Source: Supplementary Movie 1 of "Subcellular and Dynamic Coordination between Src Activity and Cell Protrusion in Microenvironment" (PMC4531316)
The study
The authors confine single human umbilical vein endothelial cells (HUVECs) in elliptical wells (20 × 80 µm) of a thin PDMS gel membrane on fibronectin-coated glass. They peel the membrane off during imaging to remove the constraint, and measure the activity of the kinase Src and the movement of the cell edge.

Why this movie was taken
It is part of the basic description of one cell before and after release. The cell expresses a plasma-membrane-targeted FRET biosensor for Src (KRas-Src). Four panels: top left, ECFP/FRET emission ratio, colour-coded from blue (0.20, low Src activity) to red (about 0.50, high); top right, DIC, with the well around the cell in the first frame; bottom left, CFP intensity; bottom right, FRET intensity. The intensity panels show where the biosensor is, not Src activity. The printed clock runs from 0.0 to 55.5 min over 38 frames, about 1.5 min apart on average; clock zero is before the membrane is removed. No scale bar is shown.

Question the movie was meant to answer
After the constraint is removed, do the cell's shape and its Src activity change, and if so when and where?

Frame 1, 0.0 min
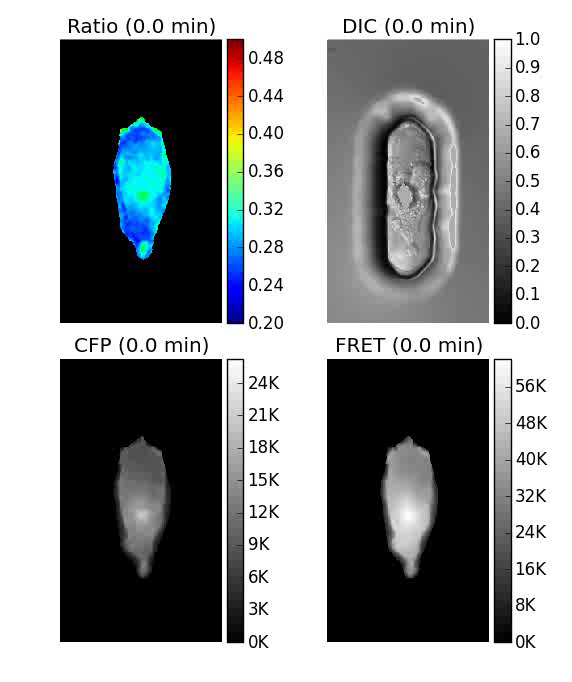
This is a single endothelial cell held in an elongated shape by the PDMS walls of its well. In spreading cells, integrins bind fibronectin and recruit FAK and Src to adhesions, where Src phosphorylates adaptors such as paxillin and p130Cas. That signalling promotes Rac activation, actin-driven protrusion and adhesion turnover, while actomyosin tension pulls back on the adhesions. The biosensor is held at the inner face of the plasma membrane by its KRas tail. In Src reporters of this type, phosphorylation of the substrate peptide lets an SH2 domain bind it, which lowers FRET and raises the ECFP/FRET ratio (PMC2517613). Peeling off the membrane will test whether release changes Src activity and edge movement.

For now the cell is confined but not quiet. DIC shows rounded bulges on its surface, probably blebs, and its narrow end has drawn back from the end wall, leaving part of the well empty. Src activity is low: ratios run mostly from 0.26 to 0.31, about 0.30 across mid-cell with a small spot near 0.33, and lowest, about 0.26–0.28, just inside both ends. Parts of the thin rim at the broad end read higher, which could be local Src activity, but the dim signal there makes the ratio unreliable. The biosensor is brightest mid-cell, probably because the cell is thickest there or holds internal membrane pools.

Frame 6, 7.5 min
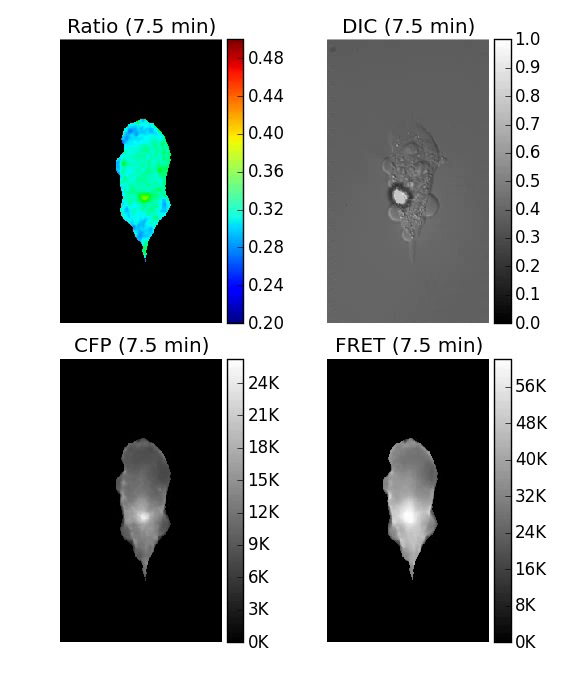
The cell has just lost its walls, and it goes on blebbing, now sideways, rather than spreading. It already blebbed inside the well, with a large bulge over the broad half at 3.0 min and another near the narrow end at 6.0 min. The well is still there at 6.0 min and gone by 7.5 min, when round, smooth bulges stand out along both flanks while the cell's area does not grow. Blebs form where plasma membrane separates from the actin cortex and cytoplasmic pressure inflates it, so the lost wall support or the pull of peeling probably let an already blebbing cell bulge outward. A fine thread trails from the narrow end, sharp from 4.5 min, probably a retraction fibre still anchored to fibronectin.

Src activity rises modestly and began to do so before release. Mid-cell goes from about 0.30 at 3.0 min to 0.31 at 6.0 min and 0.32 at 7.5 min, while the zone above the thread makes most of its gain inside the well, from about 0.26 to 0.29 between 4.5 and 6.0 min. The flank blebs and areas near both ends stay lower, about 0.28–0.31, so the rise does not start at an advancing edge. Mechanical stress from peeling could add to Src activity, but removing the PDMS may also shift the optical background, and neither explains the earlier part. The high-ratio rim at the broad end has largely vanished, favouring the earlier suspicion of an artefact.

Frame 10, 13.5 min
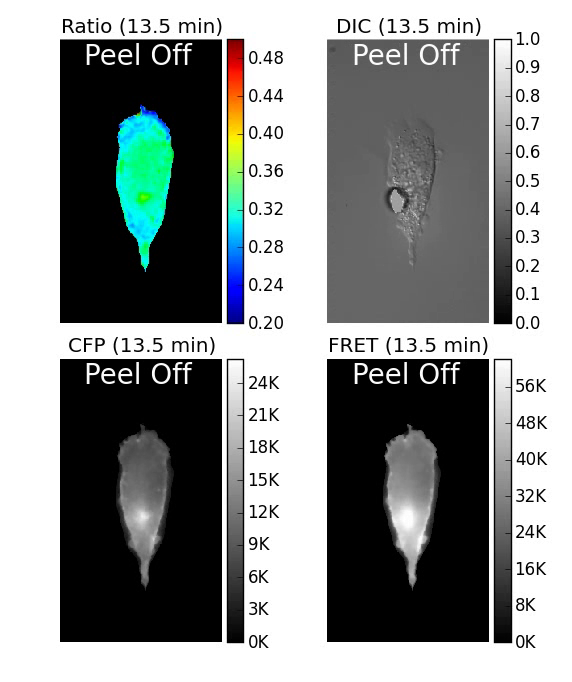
The cell is recovering its cortex and starting to spread, mainly at its ends. The large flank blebs are shrinking by 9.0 min, but the cell still makes new ones: a broad bleb swells over the shoulder of the broad end at 9.0–10.5 min and is gone by 12.0 min, and only small flank bulges remain at 13.5 min. In other cells, blebs retract over one to two minutes as a new cortex forms and contracts under the detached membrane (PMC4632591), and that probably happens here. At the broad end, a fine spike already seen at 4.5–6.0 min drops in and out of the outline, probably because it is near the detection limit rather than because it retracts. Beside it a thin, ragged margin appears by 13.5 min, probably an early actin-driven protrusion. The narrow thread has thickened and lengthened slightly, with a rounded knob at its tip at 10.5–12.0 min, so cytoplasm has probably entered it. The flanks widen too inconsistently between frames to count as spreading.

Src activity holds at about 0.31–0.33 mid-body, so the rise outlasts most of the blebbing, although a lasting background shift remains possible. The new broad-end margin reads only about 0.23–0.28, giving no sign that high Src leads this protrusion, but its dim signal makes that ratio uncertain.

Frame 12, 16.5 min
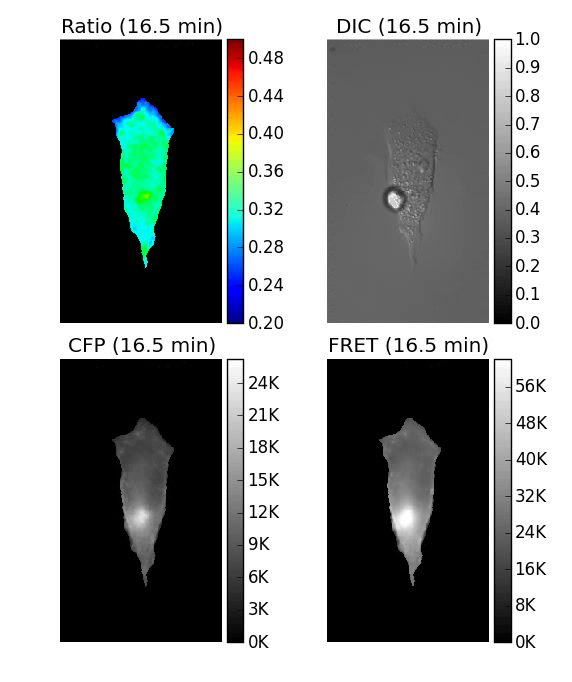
The cell is now spreading mainly from its broad end. By 16.5 min the ragged margin there has become a thin sheet with a blunt apex and two flared corners, a shape reached stepwise through 15.0 min. Actin polymerisation probably drives the sheet forward, while integrin adhesions probably hold the corners and contractile tension draws the edge inward between them. The narrow end does not match this advance: its thread stays about as long in DIC, and the slightly shorter outline at 16.5 min reflects loss of its dimmest signal. The flanks seem to narrow mostly because a faint halo outside the membrane signal drops out of the outline, so this is not evidence of contraction. The last flank bulges are no longer seen.

Src activity stays raised in the body, at about 0.31–0.33, and the cooler zones just inside both ends climb slightly toward that level. The advancing sheet's rim remains lowest, about 0.22–0.29. Low Src there would mean protrusion does not need a local peak, but in so thin and dim a sheet, background could also depress the ratio.

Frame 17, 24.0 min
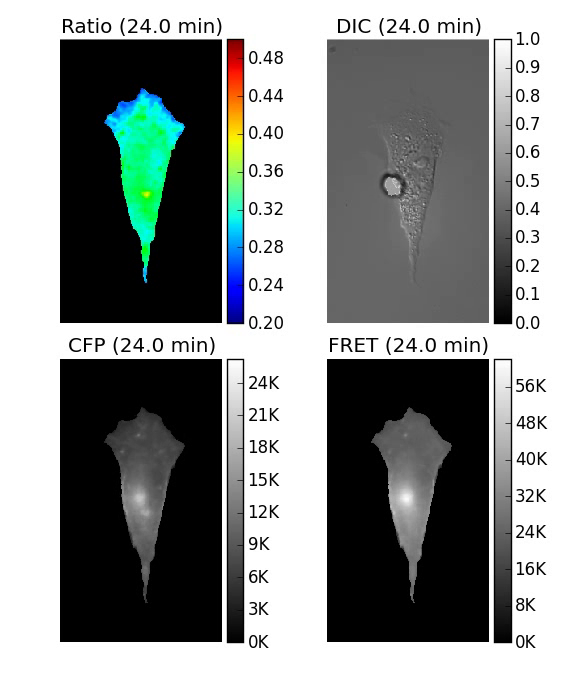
The cell is turning from its well shape into a fan with a lengthening tail, a polarised form. The sheet at the broad end pushes forward and sideways, fastest up to 19.5 min, and its corners spread about a third wider apart. Its edge is indented beside the apex at 21.0 min, then partly fills in, as expected if actin growth and new adhesions advance it in patches. The opposite half narrows into straight flanks, probably under actomyosin tension, while its tail also extends. The brightest biosensor pool begins a clear shift toward the broad end after 16.5 min. A refractile particle on the cell shifts the same way, so the thick cell body as a whole is probably following the sheet.

Src activity in the body edges up to about 0.33 at 18.0 min and then levels off at 0.32–0.34, and the region above the tail warms slightly but stays lower, near 0.31. The sheet's rim remains lowest, about 0.26–0.30, even as it grows. The small mid-cell hot spot, near 0.37–0.38, coincides by 24.0 min with a spot seen in CFP but hardly in FRET, and it stays behind as the bright pool moves away. This may be an internal compartment with a weakened acceptor, or blue autofluorescence, rather than active Src at the membrane.

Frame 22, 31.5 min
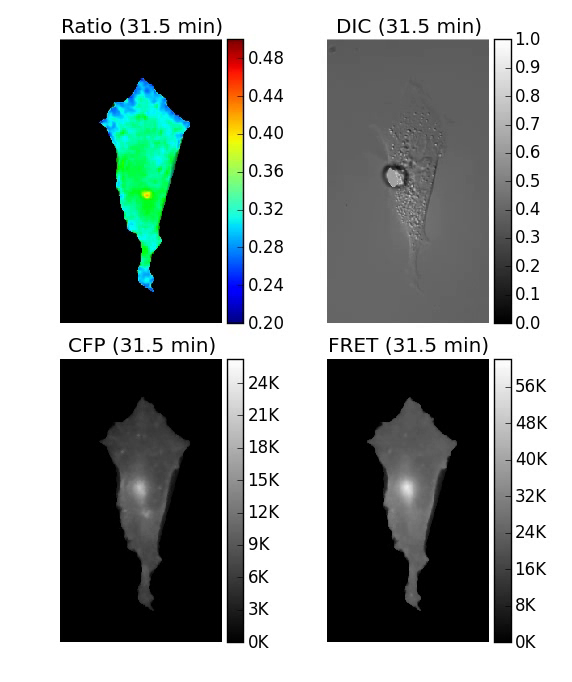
The cell is now spreading from both ends. The tail tip swells from a thread into a small lobe by 27.0 min while its end creeps outward, so it is probably building its own actin-driven protrusion. The broad sheet resumes its advance after 25.5 min, first as a rounded lobe and then as a pointed apex between wider corners. A small corner also forms where body meets tail, perhaps at a new adhesion. The opposite lower flank becomes scalloped, probably by small protrusions between adhesions. The brightest biosensor region keeps shifting toward the broad end, more slowly than before, as the thick cell body probably follows the sheet.

Src activity in the body stays near 0.32–0.34, slightly higher in the lower half. Both the sheet's rim and the new tail lobe read only about 0.27–0.31, so the low ratio accompanies thin, extending regions at either end; the tail tip fell to this level as it spread. Protrusion may not need a local Src peak, though dim signal could produce the same pattern. The late high-ratio flank rim lies in dim halo and is not convincing activation.

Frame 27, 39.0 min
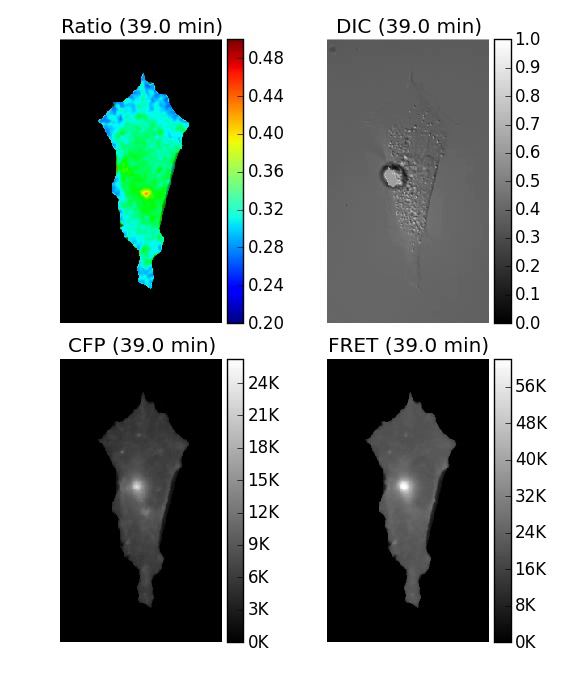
The cell's spreading slows and becomes local. The broad sheet's outer corners hold nearly still, probably anchored by adhesions, while its pointed apex draws out into a fine spike by 36.0 min with the margins beside it more indented. Actin probably extends the tip while contraction or local retraction shapes the margins, though the spike could also be a thread left by a withdrawing edge. The tail stops advancing: its hooked tip rounds off and recedes slightly while its neck thickens, so growth there was intermittent. A new flank protrusion starts as a speck at 33.0 min and grows into a small lobe.

Src activity in the body stays near 0.32–0.35. The flank lobe reads below 0.30, like the sheet's rim and tail, so a third extending site lacks a detectable Src peak. Dimness no longer looks like the whole reason: by 37.5–39.0 min parts of the body are as dim as the sheet yet read about 0.32, against 0.30 in the sheet. The brightest biosensor pool stops shifting and becomes more compact, perhaps clustering internal membranes, though altered DIC detail suggests focus may contribute.

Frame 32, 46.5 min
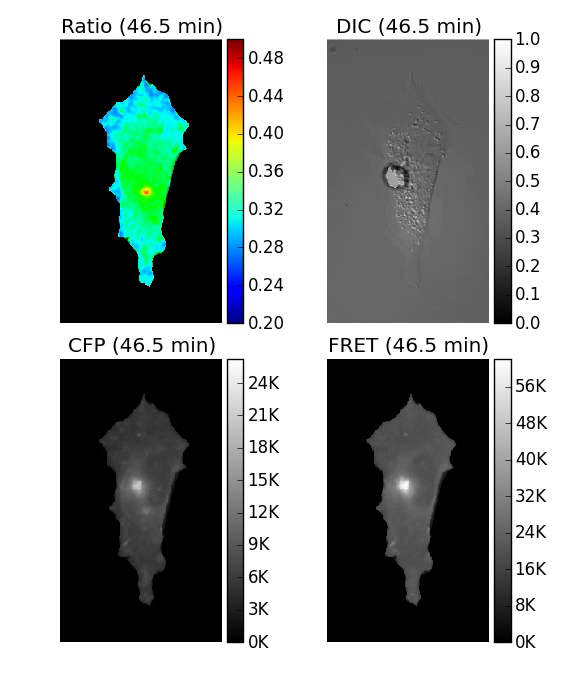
The cell has largely stopped lengthening and now makes small sideways protrusions. The broad sheet's apex and outer corners stay put, probably held by adhesions, while the tail tip recedes slightly. Just behind those corners the sheet fills outward, and from 43.5 min a second pointed corner sharpens on the straighter flank. On the opposite flank, the earlier lobe becomes pointed and another small point emerges nearer the tail. Points separated by inward-curved edges suggest local actin growth that gains adhesions, with contractile tension drawing in the membrane between them, though adhesions and actin are not labelled here. As the cell flattens, a darker oval, probably the nucleus, becomes clear in the broad half, with the bright biosensor pool beside it.

Src activity in the body holds near 0.32–0.35, and the new flank points read about 0.26–0.30, again without a detectable peak. The tail stays near 0.29–0.31. The mid-cell hot spot climbs to about 0.43, but its extra CFP does not grow; the spot stands out more as the surrounding biosensor and its own faint FRET excess dim. It is therefore more likely an internal compartment, perhaps an acidic one quenching the acceptor or an autofluorescent one, than rising membrane Src activity.

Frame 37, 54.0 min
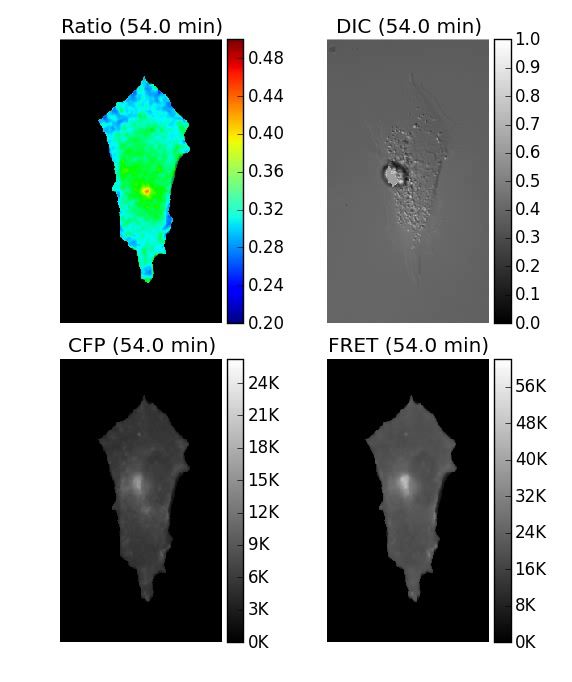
The cell keeps its elongated shape while remodelling its sides. The straighter flank near the tail starts a new protrusion by 51.0 min, which bulges at 52.5 min and becomes scalloped by 54.0 min, while the rounded lobe below it sharpens into a corner. Actin growth followed by new adhesions and local contraction would produce this sequence. On the opposite flank, the earlier point shrinks and the notch behind the broad sheet's corner straightens, so these small protrusions are transient. The tail shortens slightly and its tip narrows, while the sheet's apex and corners barely move.

Src activity in the body stays near 0.32–0.35, with no return to the confined level. The new bulge falls to about 0.21–0.27 at 52.5 min. It is about a fifth dimmer than the rest of that flank, so thin membrane or edge movement between the CFP and FRET exposures could contribute to this low ratio. A bright biosensor spot, probably folded or ruffled membrane, peaks then too, but it sits nearer the tail, at the corner rather than in the bulge. The main biosensor pool loses about a quarter of its peak brightness after 49.5 min in FRET and slightly less in CFP, while the cell's total signal holds. Focus drift or dispersal of the pool is therefore more likely than loss of biosensor.

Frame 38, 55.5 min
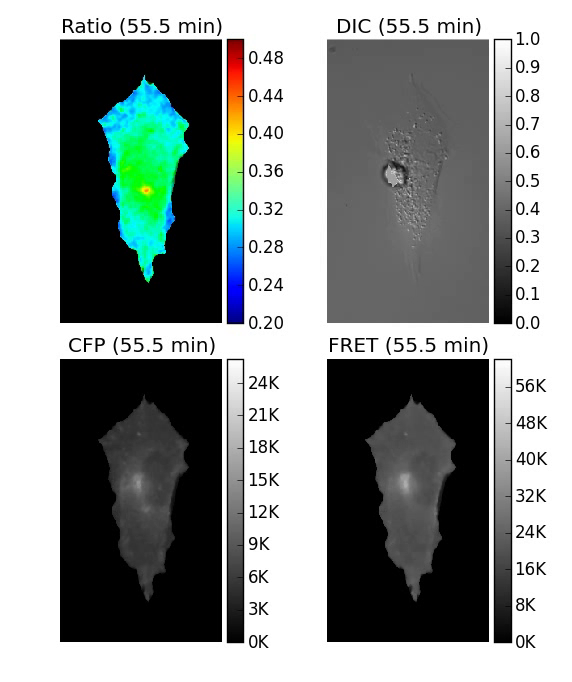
The cell now renews protrusion along both flanks while its ends stay nearly still. The flank opposite the recent bulge, almost straight at 54.0 min, pushes out three shallow lobes, one replacing the shrunken point there. The recent scalloped bulge becomes a broader, pointed lobe, and the tail tip tapers without lengthening. The flanks are therefore still active, with small protrusions probably built by actin and separated by adhesions or contractile edge.

All these new lobes read about 0.25–0.28, beside a body still near 0.31–0.35. Repeated low ratios at fresh protrusions argue against a detectable Src peak driving them. Even the broad sheet reads about 0.30 where equally bright body reads 0.33, so dimness is not the whole explanation, although edge movement between exposures could still contribute at the small lobes.

Over the movie, a cell already blebbing in its well blebs sideways on release, then spreads into a broad sheet and narrow tail and nearly doubles its area. Src activity in the body apparently climbs by about a tenth between 3.0 and 18.0 min, partly before release, and stays raised. One cell cannot separate freed space from peeling stress or a drift that began in the well.

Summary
Confinement sets this endothelial cell's initial shape. Fibronectin adhesions, actin growth and contractile tension probably govern what follows, though none is labelled. Src normally acts at adhesions to promote protrusion and adhesion turnover. In the well (0–6.0 min) the cell is tapered and already blebbing, with its narrow end drawn back from the wall and ratios mostly 0.26–0.31, drifting upward after 3.0 min. By 7.5 min the wall is gone and blebs bulge from the flanks without any gain in area. Blebbing continues over the broad end until 10.5 min and has mostly stopped by 13.5 min, probably as cortex reassembles. A ragged margin at the broad end (13.5 min) becomes a thin sheet that advances and widens until about 31.5 min, while the tail lengthens and forms its own lobe. End-to-end length grows by about half. Lengthening then stalls: the sheet's apex and corners hold after 36.0 min, the tail tip recedes slightly, and small flank protrusions come and go until 55.5 min. Area nearly doubles overall, and the cell stays elongated, broad at one end and narrow at the other. The body ratio levels off at about 0.32–0.35 after 18.0 min, while thin, extending regions usually read lower.

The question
The movie answers partly. Shape clearly changes: the tapered cell at 0.0 min blebs sideways at 7.5 min, starts a broad-end margin at 13.5 min and has a wide, pointed sheet and tail by 31.5 min. Later change is mainly along the flanks (46.5 and 55.5 min). Apparent Src activity also rises, by about a tenth, across most of the body: mid-cell reads about 0.30 at 3.0 min, 0.31 at 6.0 min, 0.32 at 7.5 min and 0.33 at 18.0 min. The rise is therefore gradual, starting before release and continuing after it, and is not a single step at peeling. It persists, while new edges stay lower (31.5 and 55.5 min). A second released cell (Supplementary Movie 2, condition not stated in its panels) is steadier in its well, shows no rise in the first frame without the wall, and climbs by about 5% over the next 3 min. That favours a response after release over an instant optical shift, but freed space, peeling stress, focus and, in the first cell, drift in the well remain unseparated. A Src-inhibited or Src-insensitive control is needed.

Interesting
First, protrusions at the sheet, tail and flanks repeatedly show low ratios, and from 37.5 min the sheet reads about 0.30 where equally bright body reads 0.32–0.33. Src may be activated more in the body than at advancing membrane, or substrate phosphorylation may be removed faster at the edge. Confidence is moderate in the pattern and low in its cause, because moving edges and uneven background still distort ratios. TIRF imaging with simultaneous CFP/FRET detection and a phosphorylation-dead sensor would test this.

Second, the bright biosensor pool shifts toward the broad end, mainly between 16.5 and 27.0 min, then stops and becomes compact beside the probable nucleus. Golgi or recycling membranes may reorient toward the main protrusion, as the Golgi does in other migrating cells (PMC5201024). However, a refractile particle on the cell moves with the pool, so the whole cell body may simply be following the sheet. Confidence is low, since focus and thickness may contribute; Golgi, Rab11 and nuclear markers would help.

Third, the persistent mid-cell hot spot matches a spot visible in CFP but hardly in FRET by 24.0 min. It barely moves while the bright pool leaves it, and its ratio climbs to about 0.43 without any growth in its extra CFP. It could be an acidic compartment that quenches the acceptor, or an autofluorescent one, rather than active Src. Confidence is moderate that it is not membrane Src; before about 22.5 min the biosensor there is too near the top of the FRET scale to judge. LysoTracker, bafilomycin, an untransfected cell and direct acceptor excitation would test it.

